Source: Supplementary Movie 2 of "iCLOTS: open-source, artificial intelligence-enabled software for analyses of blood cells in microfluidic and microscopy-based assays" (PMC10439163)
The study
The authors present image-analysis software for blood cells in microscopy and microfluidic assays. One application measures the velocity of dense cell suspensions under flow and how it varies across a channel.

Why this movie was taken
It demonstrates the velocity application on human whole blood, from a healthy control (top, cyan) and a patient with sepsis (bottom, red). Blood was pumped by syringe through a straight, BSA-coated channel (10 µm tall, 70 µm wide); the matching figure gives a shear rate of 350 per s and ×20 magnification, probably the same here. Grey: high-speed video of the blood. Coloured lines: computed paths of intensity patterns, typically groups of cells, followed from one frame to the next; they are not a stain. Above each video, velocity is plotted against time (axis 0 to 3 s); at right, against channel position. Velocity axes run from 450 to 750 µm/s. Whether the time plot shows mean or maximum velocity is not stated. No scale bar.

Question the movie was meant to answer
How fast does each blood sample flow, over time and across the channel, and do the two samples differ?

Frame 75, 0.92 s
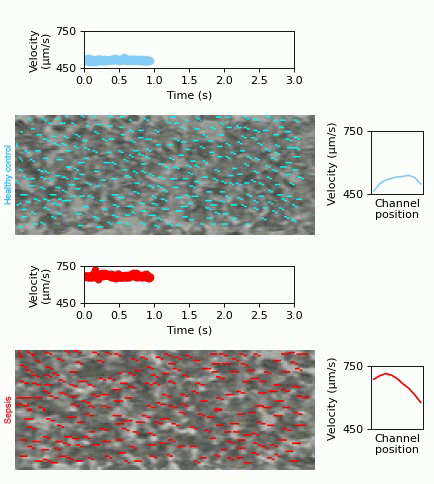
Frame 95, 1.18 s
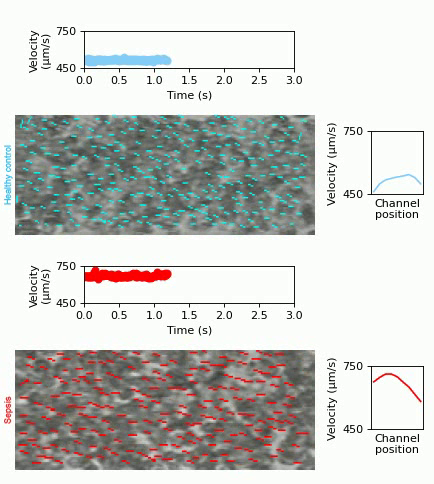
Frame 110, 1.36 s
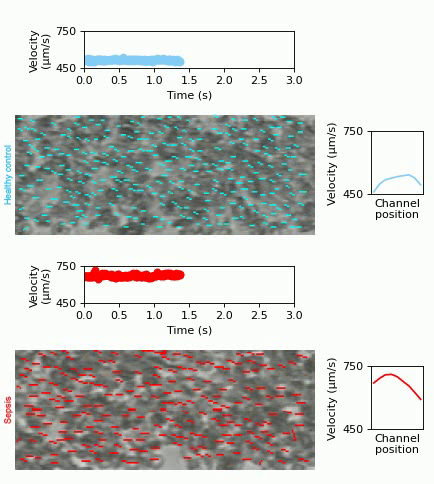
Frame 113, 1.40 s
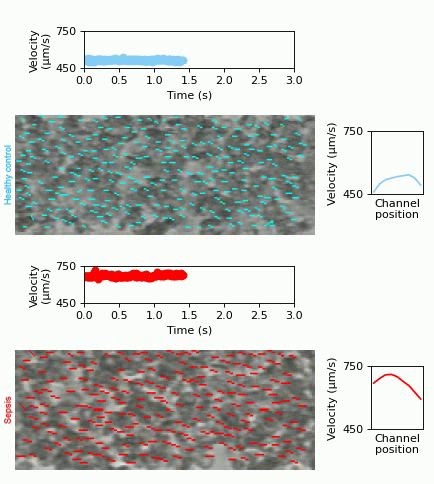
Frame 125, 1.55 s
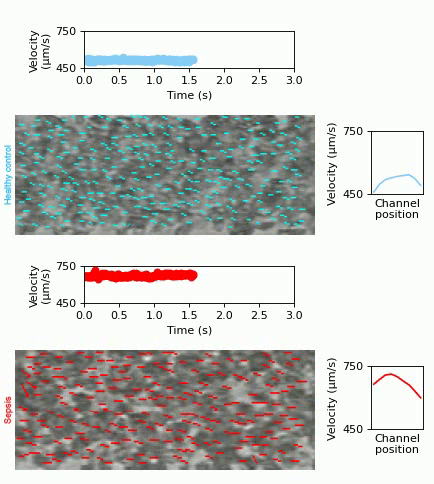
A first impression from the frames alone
Sepsis wall streams trade places as cell-poor patches gather at one wall. Seen: the cell pattern along one wall moves at about 590 µm/s against 700 at the other until about 0.8 s. It is slightly faster at 1.2-1.7 s and slower again near 2.6 s (speeds assume the view spans 70 µm). The formerly slow wall holds more pale, probably plasma-rich patches while it is fast, including the pocket at about 1.35-1.40 s. Established: red cell content sets local viscosity, and velocity can skew away from the cell-rich side. Inference: drifting packing of cells across the channel steers the profile within about a second. The plotted profile behaves as a running average and hides most of this. There are only a few swings, so the link could be coincidence.

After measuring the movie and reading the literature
Blood lanes swap speed as cell-poor patches pass
In one recording of septic blood in a flat microchannel, the stream along one wall went from slower to faster than the stream along the other wall and back within three seconds, mostly in step with paler, probably cell-poor blood passing along it, while the speed averaged across the channel hardly changed.

What this movie cannot test comes first: plasma flow, calibrated haematocrit, pressure, or more than one donor per group. A direct test of wall-to-wall coupling at short scale was run and found none.

Blood in a channel ten micrometres deep flows almost as a sheet, so each lane should move at a speed set by its own viscosity and hence its red cell content (established knowledge). The movie's plots suggest a sepsis profile in which one wall is always slower. The pattern itself says otherwise.

With the drawn tracks masked, I measured displacement by cross-correlation in nine lanes. In the one septic sample the top fifth moves at about 700-710 µm/s and the bottom fifth at 594-619 for most of the first 0.8 s. The bottom leads in two clear episodes, 1.15-1.79 s and 2.00-2.39 s, and the top leads otherwise. The first swap appears in 4 of 4 windows along the view, the return clearly in 3 of 4. The authors' own track lengths give the same curve, r 0.98. Width-averaged speed varies by about 1%. The plotted profile follows a cumulative mean and hides the exchange.

Packing mostly agrees. The bottom lane's pale fraction doubles as it speeds up. Speed and brightness differences move together in 7 of 8 swings, r 0.84, though on about eight effective samples and with almost no link in the first 0.9 s (r 0.19). Along each lane, paler places are faster at the same instant, 5 of 5 lanes in both bloods. In sepsis the speed pattern arrives downstream 17-19 frames later, a little over the 14-15 of transit, which argues against a blockage or pump change outside the view.

The likeliest reading is that cell-poor stretches pass through and take more of a fixed flow. A paler middle goes with slower walls in 4 of 4 wall strips, weakly, as sharing predicts. But a paler wall does not slow the opposite wall except in the one slow swing, and visible cells in thin patches may simply ride nearer mid-depth. Cause is therefore inferred.

Healthy blood swings about half as much; its overall packing link fails, 7 of 11 swings. Nothing here is shown to be about sepsis.

The source paper reports an averaged blunted profile and differences between successive segments, not reversals. Oppositely skewed haematocrit and velocity are known after bifurcations, and haematocrit variations along the channel reshape profiles in hypoxic sickle blood. This is a time-resolved case of a known kind, useful mainly as a caution about averaged profiles.

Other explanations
1. Depth-sampling bias (about 0.17, may add to the main one): visible cells in cell-poor patches may ride nearer mid-height, where fluid is faster. For: it travels with patches, and the local speed-brightness link is strong while the opposite-wall link is absent locally. Against: by itself it would not slow a wall when the middle is paler nor keep the width mean within 1%. Not excluded.
2. Coincidence of slow trends between packing and the big swap (about 0.08). For: about 8 effective samples, r 0.19 before 0.9 s. Against: 7 of 8 swings agree, high-passed r 0.56, local link in 5 of 5 lanes.
3. Obstruction, bubble or pump change outside the view (about 0.05). Against: this should act along the whole view at once; changes arrive downstream later, zero-lag r 0.35 against 0.74 at 18 frames; mean speed is steady.
4. Overlay, tracker or compression artefact (about 0.03). Against: the authors' tracks agree, r 0.98.
5. Sideways drift of the frame (about 0.02). Against: the peak moves several bands, tens of µm of a 70 µm channel, and no wall enters the view. Direct registration was unusable in sepsis.
Separate question, sepsis specificity: cannot be judged, 1 donor each; healthy blood swings too.

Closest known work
Nearest: PMC4065105 (opened): human red cells in bifurcating microchannels; haematocrit skewed to one side and velocity skewed the opposite way, attributed to local viscosity. Same relation; differs in being time-averaged and set by branching geometry.
PMC12757044 (opened): hypoxic sickle blood; haematocrit varying along the channel (12-35%) is seen as temporal fluctuations and sets the instantaneous profile shape. Differs: sickle blood, square 20 µm channel, blunting rather than side-to-side exchange, and haematocrit relatively uniform at 21% oxygen.
PMC2631282 (opened): 12 µm thick quasi-2D channel; single-cell velocity fluctuations driven by concentration and velocity gradients, not lane-scale swaps.
PMC10767057 (opened): skewed haematocrit and velocity after bifurcations; steady averages.
PMC9004467 (seen in search only): bulk and wall flow components in sickle blood.
Left as new: a time-resolved reversal of side-to-side skew within about a second in one septic sample in a shallow straight channel, hidden by the plotted running average.

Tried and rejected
Drift by static-background registration: no usable fix in sepsis (r 0.08-0.14); in healthy a dark speck stays put. Overlay contamination: rejected by masking and by the authors' tracks. Outside obstruction or pump change: disfavoured by downstream lag and steady mean. Opposite-wall coupling: not found at short time or locally along the view, so 'trading places' through packing rests on the slow swing. Healthy packing link over the whole view: not significant, 7 of 11 swings, and r -0.41 in 0.9-1.9 s. My healthy speeds are lower than the plotted ones and its plotted curve was digitised poorly, so only relative changes are used there.

